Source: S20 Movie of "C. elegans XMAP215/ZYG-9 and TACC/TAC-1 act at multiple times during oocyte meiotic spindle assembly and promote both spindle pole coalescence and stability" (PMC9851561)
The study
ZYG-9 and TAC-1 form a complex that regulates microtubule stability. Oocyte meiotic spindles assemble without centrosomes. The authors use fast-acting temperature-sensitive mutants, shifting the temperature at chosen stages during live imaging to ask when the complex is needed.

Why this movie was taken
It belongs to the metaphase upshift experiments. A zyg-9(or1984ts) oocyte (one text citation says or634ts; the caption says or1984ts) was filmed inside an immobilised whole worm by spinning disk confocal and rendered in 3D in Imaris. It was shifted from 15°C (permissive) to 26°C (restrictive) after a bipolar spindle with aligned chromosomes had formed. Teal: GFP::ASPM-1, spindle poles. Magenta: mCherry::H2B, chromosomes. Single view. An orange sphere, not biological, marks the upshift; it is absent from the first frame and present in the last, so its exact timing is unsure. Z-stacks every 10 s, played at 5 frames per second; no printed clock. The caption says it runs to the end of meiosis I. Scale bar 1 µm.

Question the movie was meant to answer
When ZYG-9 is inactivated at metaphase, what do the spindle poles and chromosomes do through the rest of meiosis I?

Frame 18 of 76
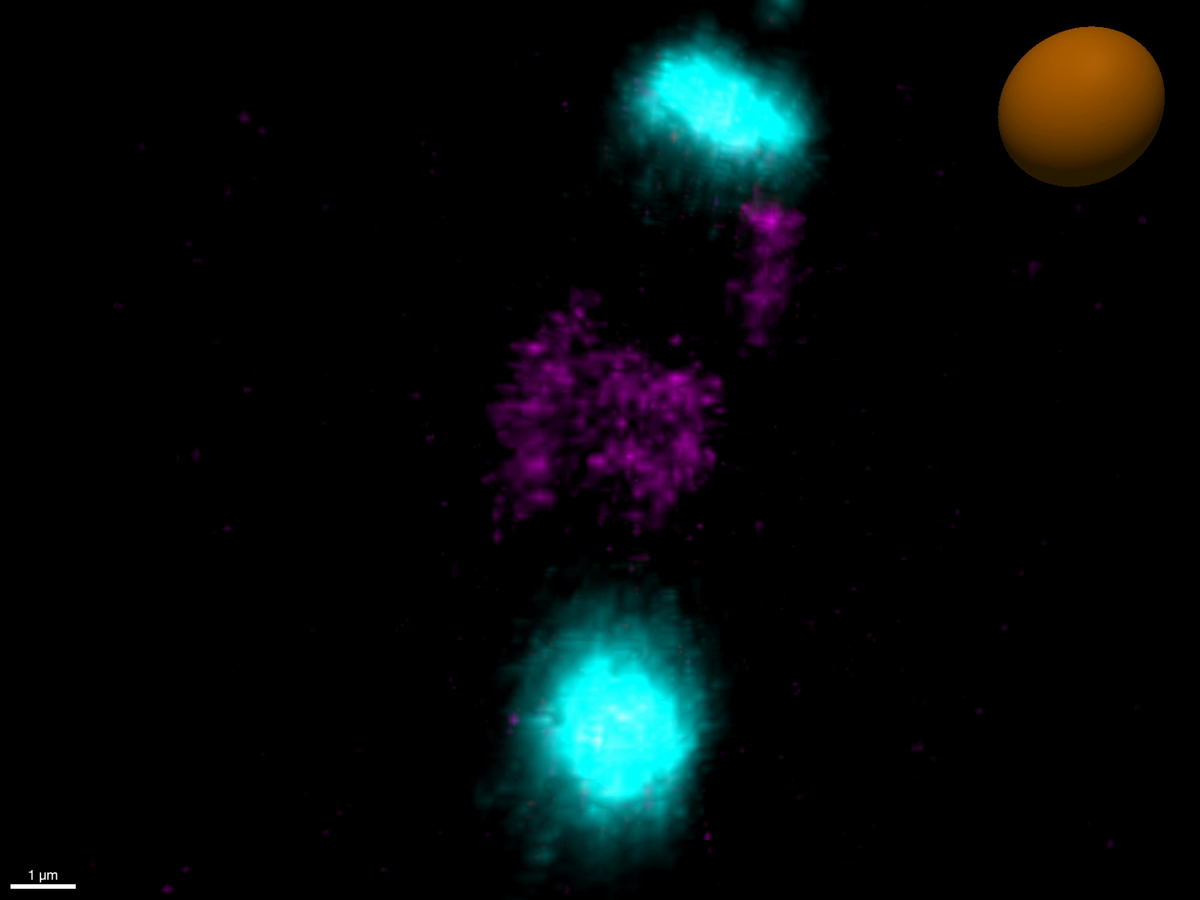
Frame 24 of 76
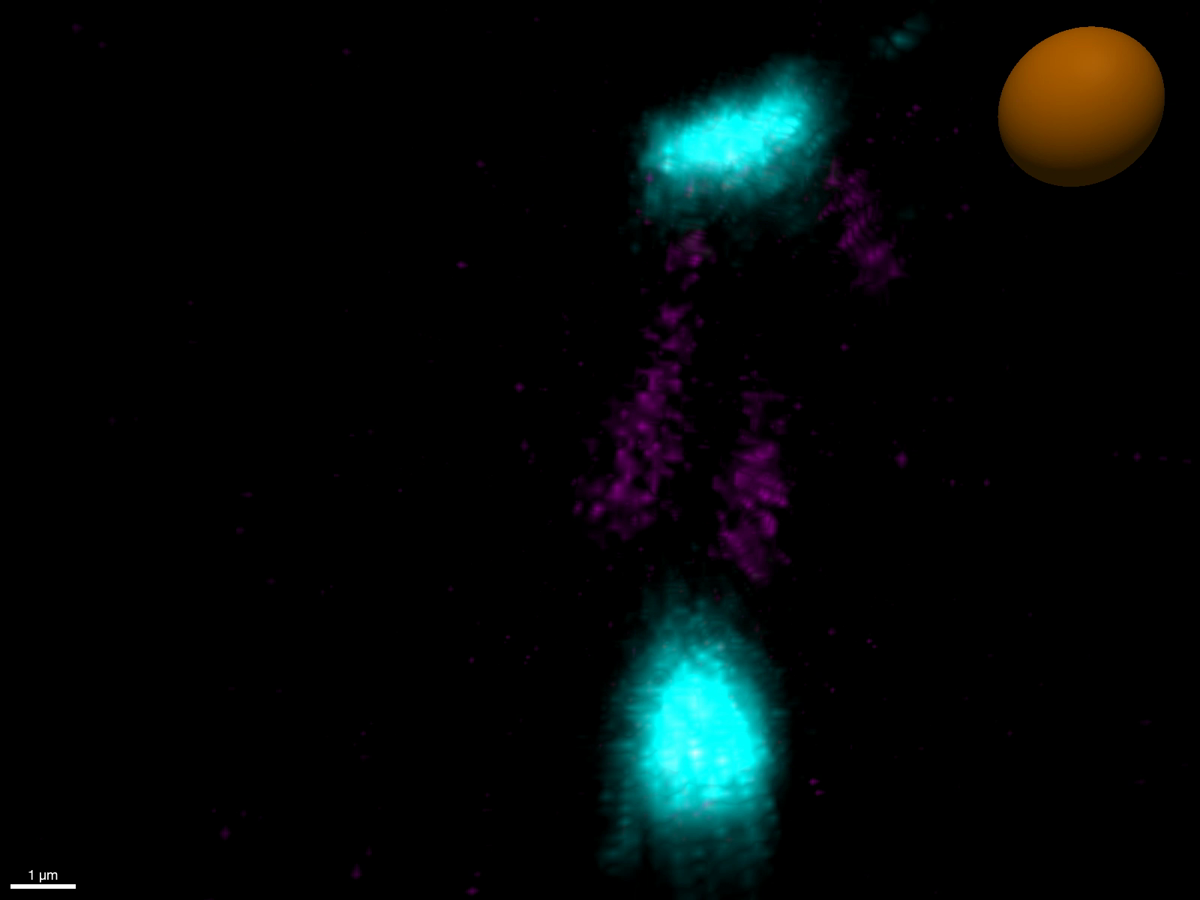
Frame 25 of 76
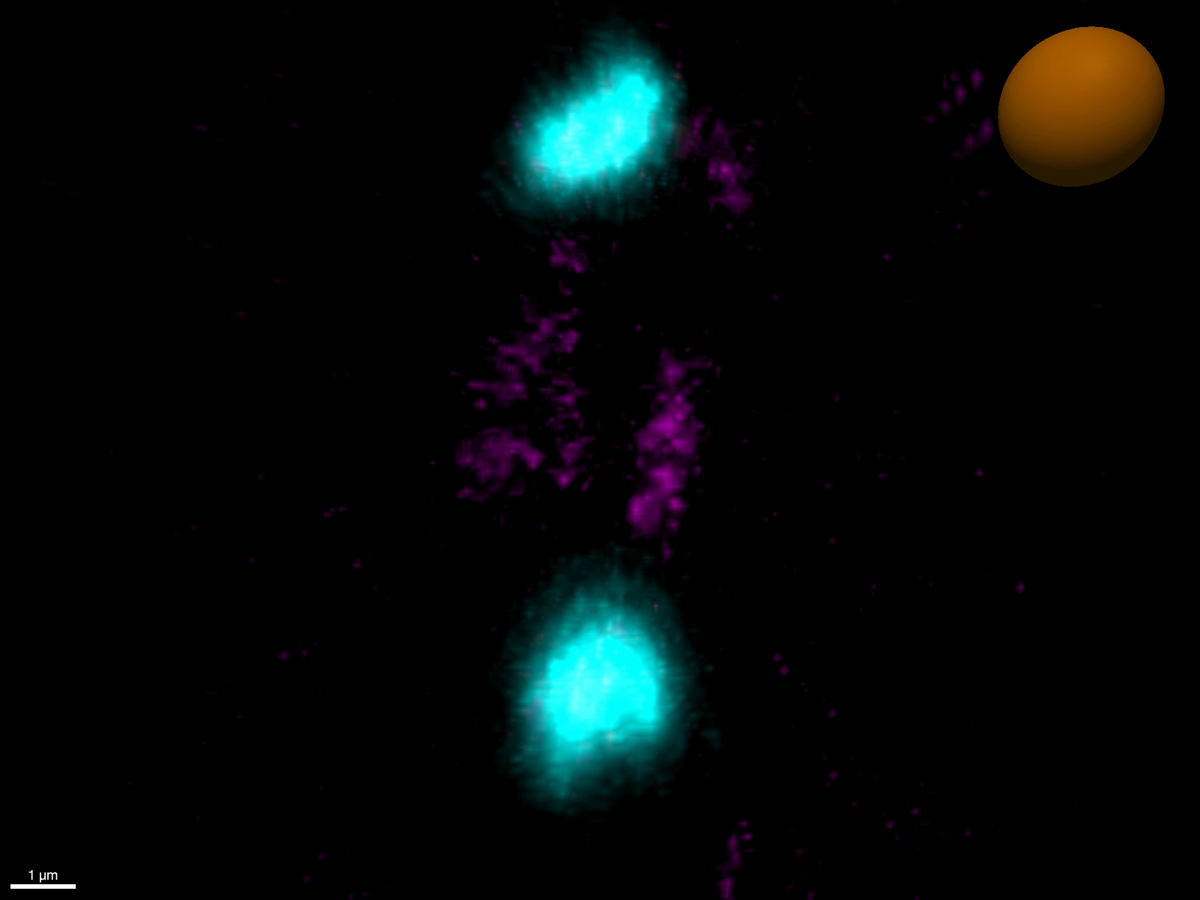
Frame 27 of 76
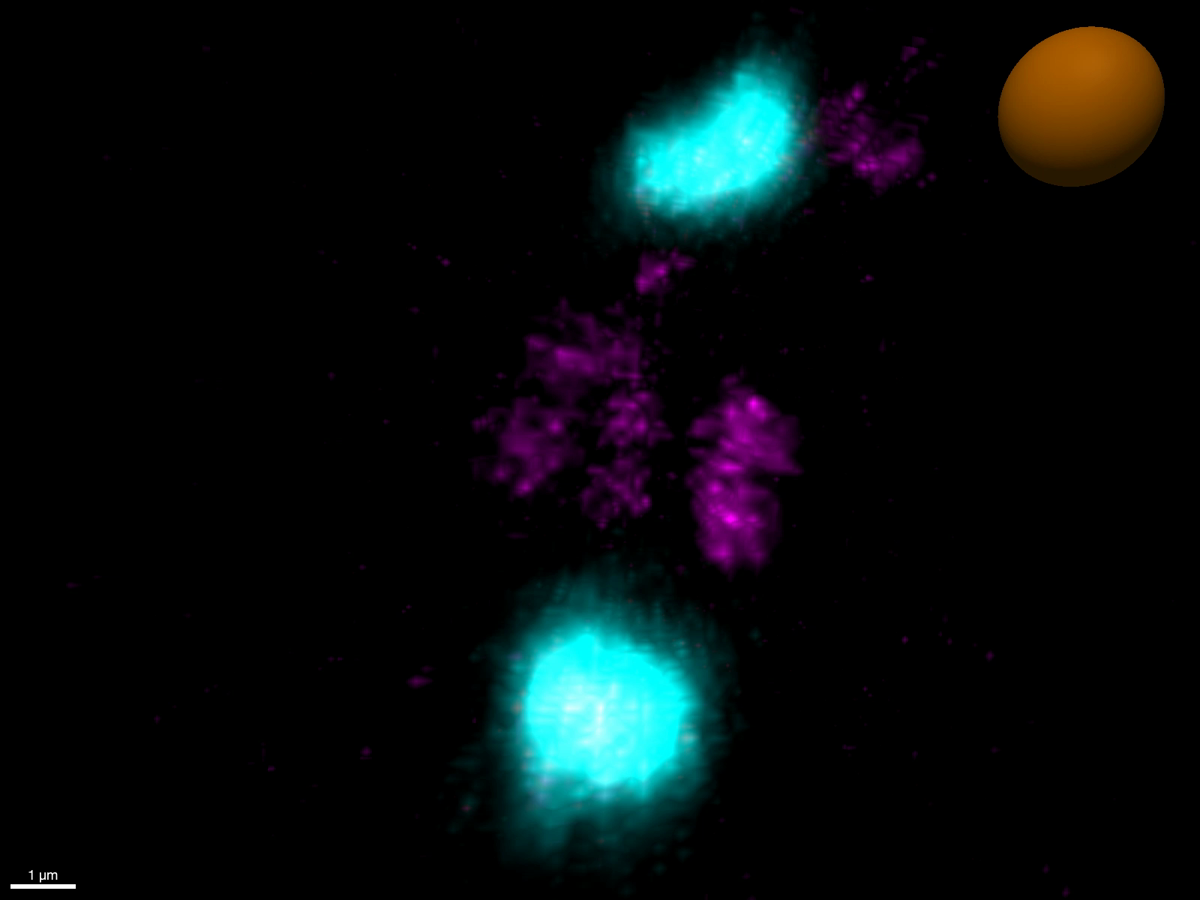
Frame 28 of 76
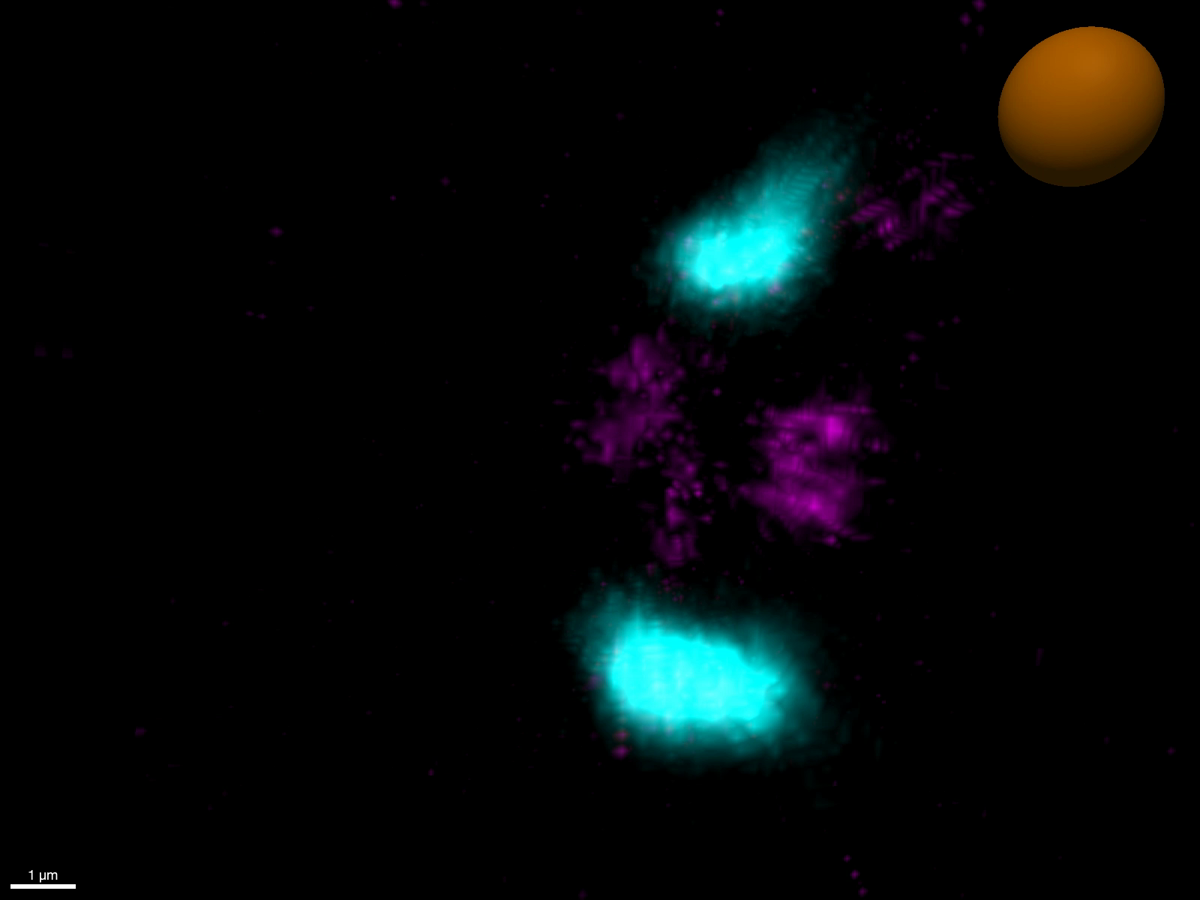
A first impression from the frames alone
One apparent bivalent leaves the plate after upshift, passes around a pole and stays there while the spindle remains bipolar. The frames show an H2B clump jutting from the mass by frame 16, clear beside one pole by frame 18, and moving from that pole's inner face to its outer flank by frames 27-31. It often looks two-lobed and no matching set appears at the other pole, so it is probably an unsplit bivalent rather than early anaphase. Established work places normal metaphase bivalents close to the equator. Staying beside a pole suggests it keeps a one-sided, pole-directed connection, possibly dynein-driven or through a stabilised attachment, when the opposing force is lost. Both poles stay focused, so chromosome positioning may need ZYG-9 at metaphase even where bipolarity does not. The plate was already ragged at frame 1, so the defect may have started before the upshift.

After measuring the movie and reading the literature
One chromosome pair strays past a spindle pole
After ZYG-9 was switched off in one worm egg whose chromosomes were already lined up, one chromosome pair left the line and came to lie beside the outer flank of a spindle pole, a defect the authors themselves filmed, counted and marked with arrows.

The mechanism cannot be tested here: the movie has no tubulin, kinetochore or motor label, and no control metaphase-upshift movie is supplied. What can be tested, the event itself, is real and is the authors' own result.

At upshift the chromosomes look aligned in the authors' matched images. From frame 12 an H2B lobe extends from the plate toward the upper pole, and by frames 17-18 it is separate. It holds on average 18% of the measured H2B at frames 18-24, though single frames range from 10 to 26%, and nothing matching leaves toward the other pole. One unsplit bivalent is the natural reading, in one oocyte.

It first moves poleward, from 2.8 to about 4 µm from the plate, while the spindle stays long. At frames 26-28 the spindle begins to shorten and the pole comes inward, so that the bivalent lies 0.5-1.0 µm beyond the pole centre. In this oocyte, 'passing around the pole' is thus partly motion of the pole. That does not generalise: in S21 the stray reached pole level before the spindle shortened, and its distance to the pole fell from about 5.2 to 2.6 µm rather than staying constant.

A sustained stray appears in 2 of the 3 other mutant metaphase-upshift movies opened: S21 and S22, where a bivalent sits beyond the pole within a microtubule extension. S19 is too disordered to score. The paper counts 11 of 47 mutant oocytes and none of 19 controls.

The reader's claim that chromosome positioning needs ZYG-9 while bipolarity largely persists is supported by those counts. The dynein or one-sided attachment idea is untested. A bundle or pole extension fits S22 and the authors' 9 of 11 association, but no ectopic pole is marked in this oocyte and the upper pole's axis does not point steadily at the stray. The final set is also unsettled: a lump on the upper set to about frame 64 suggests inclusion there, but H2B totals give the upper set less, not more.

The S20 caption names the congression defect, S9B and S10A mark this bivalent with arrowheads as far as the outer flank, and the text reports it. Fig 7B, which captions assign to this oocyte, does not match it. Acute ZYG-9 loss elsewhere splays midspindle bundles, while acute dynein loss leaves alignment grossly intact. Little is left as new beyond timing in one rendered movie.

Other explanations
1. Dynein pulling or a one-sided stabilised attachment (first reader), about 30%. For: poleward motion in a spindle of constant length here (frames 12-26) and in S21 (position 0.51 to 0.94 of half-length at frames 40-44, spindle 12-13 µm). Against: untested; does not by itself explain a stray held beyond the pole.
2. Passive: the pole shortens past a bivalent left behind, about 15% alone. For: the crossing coincides with shortening here. Against: poleward movement came before shortening, here and in S21.
3. One half-bivalent in early anaphase, about 5%. For: 10% of H2B in some frames. Against: mean 18% and no partner.
4. Granule, sperm DNA or tilted plate edge, below 5%. Against: traced out of the plate; marked by the authors in projections and in rotated snapshots.
5. Misaligned before upshift, about 10%. For: ragged, dim plate at frame 1 and an upward bump at frames 2-7. Against: the authors' 580 s images look aligned; the stray leaves from another place.
6. Temperature alone, below 5%: 0 of 19 controls.

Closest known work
Nearest: PMC9851561 (source, opened): same oocyte, same event, marked and counted. Left as new: only distances and timing relative to shortening in one oocyte.
PMC9757581 (ZYG-9 degron; passages opened): rapid ZYG-9 loss fragments poles and splays midspindle bundles away from chromosomes; a single bivalent on a pole's outer flank was not found in the passages read.
PMC8963883 (dynein degron; passages opened): acute dynein loss splays poles without grossly disrupting alignment; does not test strays.
PMC10329006 (4D bivalent tracking; passages opened): distance of each bivalent to the equator in controls and kinetochore/KLP-19 depletions; different genes.
McNally 2014, PMC3967969 (could not be opened): cited in the source as showing katanin maintains congression by upshift.

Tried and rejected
Against my reading: (1) The near-constant stray-to-pole distance failed in S21: about 5.2 µm at frame 40, 2.6 µm at frame 44, 2.9 µm at frame 46; there the stray reached pole level before shortening, so 'the pole is drawn in past it' is not general (1 of 2 oocytes measured; S21 is viewed at another rotation, and several of its frames picked up granules). (2) H2B in upper versus lower set, frames 54-76, gave 0.49-0.86, opposite to an extra bivalent in the upper set; brightness varies with depth and the lower set is cut by the frame in places, so not decisive, but the authors' 1340 s image shows two similar sets. (3) Pole axis to stray angle scatters from 16 to 70 degrees. (4) No ectopic pole marked in this oocyte. (5) Automated stray scoring failed in the control movies, so absence there rests on the eye. (6) My earlier statement that Fig 7B shows this oocyte is withdrawn.

